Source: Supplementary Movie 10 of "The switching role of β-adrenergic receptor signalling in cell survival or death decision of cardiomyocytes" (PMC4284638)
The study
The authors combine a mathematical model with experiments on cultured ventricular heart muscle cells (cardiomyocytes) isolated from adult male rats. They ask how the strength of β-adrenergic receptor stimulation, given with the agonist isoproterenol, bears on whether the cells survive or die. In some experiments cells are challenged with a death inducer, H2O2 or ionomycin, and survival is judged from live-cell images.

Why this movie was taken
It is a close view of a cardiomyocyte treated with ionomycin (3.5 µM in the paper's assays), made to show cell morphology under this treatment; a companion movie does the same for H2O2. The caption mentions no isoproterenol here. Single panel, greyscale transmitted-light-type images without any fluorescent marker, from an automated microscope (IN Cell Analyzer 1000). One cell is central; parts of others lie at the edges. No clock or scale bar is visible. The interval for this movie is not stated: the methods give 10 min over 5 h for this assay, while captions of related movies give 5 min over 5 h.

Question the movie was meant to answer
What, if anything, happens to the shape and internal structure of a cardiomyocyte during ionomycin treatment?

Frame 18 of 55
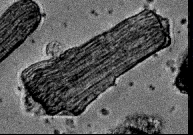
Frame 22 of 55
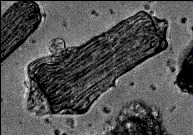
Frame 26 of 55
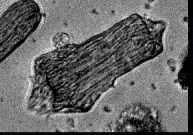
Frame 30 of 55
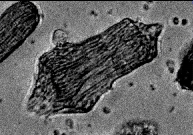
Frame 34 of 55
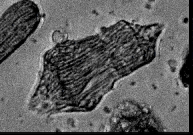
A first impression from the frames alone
The contractile core tears away from a membrane that stays pinned at a few points. Seen: the core front withdraws from both ends while an outer outline stays behind. The core loses about 60% of its length, but the tip-to-tip outline loses only about 15-20%. The flared tip holds and the narrower tip slips, leaving pointed, cytoplasm-like pockets. Known: a hypercontracting isolated myocyte more usually draws its whole outline in to a block or ball. Inference: the link between terminal sarcomeres and membrane (intercalated-disc remnant or costamere) gives way before the adhesion to the dish. This would make the cell an unplanned strength test of the two junctions in series.

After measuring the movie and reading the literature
Dying heart cell contracts inside pinned-down ends
In one heart muscle cell given a calcium-raising drug, and in 5 of 11 isolated shortening cells of the matching wide-view movie, the dense contractile part shrinks while points of the cell edge stay behind, leaving pale pointed pockets whose cause (tearing or stretching) these unlabelled images cannot settle.

What cannot be tested comes first: without membrane, sarcomere or adhesion labels, or depth, nobody can say from this movie which link gave way. An ionomycin-specific effect was checked and is not shown (5 of 11 cells against 0 of 7 in H2O2, p = 0.10).

What is seen is clear. A rod-shaped rat heart cell in ionomycin withdraws its dense, striped mass from both ends while two points of the outline stay behind. It ends as a dark block between two pale wedges, not the rounded body its caption describes. After correcting drift of at most 5 px, the dense mass loses 60-64% of its length and the tip-to-tip distance 15-17%. The left tip holds; the right slips about 15 px. The tips never pass the old ends, so the wedges are not outgrowths.

The interpretation is partly supported. Before any wedge opens, both ends creep inward 5-8 px with the outline still following, so attachment yields too; the inner link is not simply first to fail. Nor are the wedges plain empty membrane: their texture matches the core and is about three times background. Measured alongside the moving left front, wedge material is dragged inward, whereas a synthetic complete tear gives zero motion there. Yet one band, soon after opening, shows a sharp jump from 0.71 to 1.72 px per frame across the front. That goes against pure stretching and suggests local slip. A second band and later windows are graded. The fair reading is mostly drawn-out peripheral material with possible partial debonding, or a dense upper part sliding over a thin adherent layer.

It is one outcome among several. Among isolated cells that shortened, counted by eye, pointed pockets appeared in 5 of 11 in the ionomycin movie and 2 of 4 in the ISO + ionomycin movie, one of the latter already flared at the start. Others became blocks, fans or balls. None was seen in 7 H2O2 cells or about 4 control cells in sampled frames, and the H2O2 close-up collapsed to a clump.

The paper cites the movie only for disrupted sarcomeres; Fig. 4h shows an angular ionomycin cell without comment, and the supplement is silent. The closest paper opened is talin loss in fly heart, where myofibrils retract from an integrin-marked edge; forceful hypercontracture damaging membranes is well known. What remains new is the live time course in an ionophore-treated cell. Labels for membrane, α-actinin and vinculin or talin, with z-sections and different coatings, would decide the cause.

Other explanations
1. Complete tear leaving an undragged membrane bag (about 10%). For: abrupt left step at frames 16-18, sharp dark front, and a local velocity jump of about 1 px/frame. Against: pocket material moves at 0.25-1.1 px/frame near the front where full slip predicts 0; pocket texture is as strong as the core's. Partial local debonding is quite possible (about 45%, overlaps the best explanation).
2. Dense upper part sliding over a thin adherent lower layer (about 25%, overlaps). For: translucent textured pockets and dark lip. Needs z-sections.
3. New protrusion or bleb (about 5%). Against: the tips never pass the old ends.
4. Drift, focus or debris artefact (<2%). Against: drift-corrected, continuous for about 38 frames, at both ends, seen in other cells.
5. Ionomycin-specific weakening, for example by calpain: untested. The H2O2 contrast is not significant, and H2O2 cells collapse suddenly, some displaced, so speed and attachment also differ.

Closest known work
Nearest, opened: PMC4482443. Talin depletion in fly heart makes myofibrils retract from cell junctions with integrin left at the edge beyond them. Same geometry; differs in being slow genetic linker loss in tissue, with labels.
PMC13705572 (opened): viper PLA2 on rat cardiomyocytes, 2-3 fold shortening to an almost spherical shape, then membrane loss. Same shortening; rounding rather than pinned points.
PMC8484475 (opened): laminin-attached rat cardiomyocytes hypercontract with a membrane-damaging toxin, blocked by a myosin inhibitor; no pockets in the passages read.
PMC12325465 (opened): review; membrane damage from hypercontracture forces, subsarcolemmal fluid blebs; no live pinned-end geometry in the passages read.
PMC8416993 (search result only): suction tests of the sarcolemma-myofibril link in skeletal muscle.
Left as new: only the live time course of pinned points and dragged pockets in an ionophore-treated adult cardiomyocyte.

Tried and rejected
The claim of no velocity jump at the front was tested with finer, front-following windows and a synthetic slip control, and was withdrawn for one band in f19-26. Drug specificity: not significant (p = 0.10). The first left-front tracker jumped to the pocket after frame 17. Early mask extents include halo and debris. Striation spectrum peaks (2.67 px early, 4.6-4.9 px texture later) are too weak to time sarcomere loss. Drift registration on the neighbouring cell was rejected because it may itself move. Searches found no direct match, but cover only openly licensed titles and abstracts; older electron-microscopy and ionophore work may be missed.

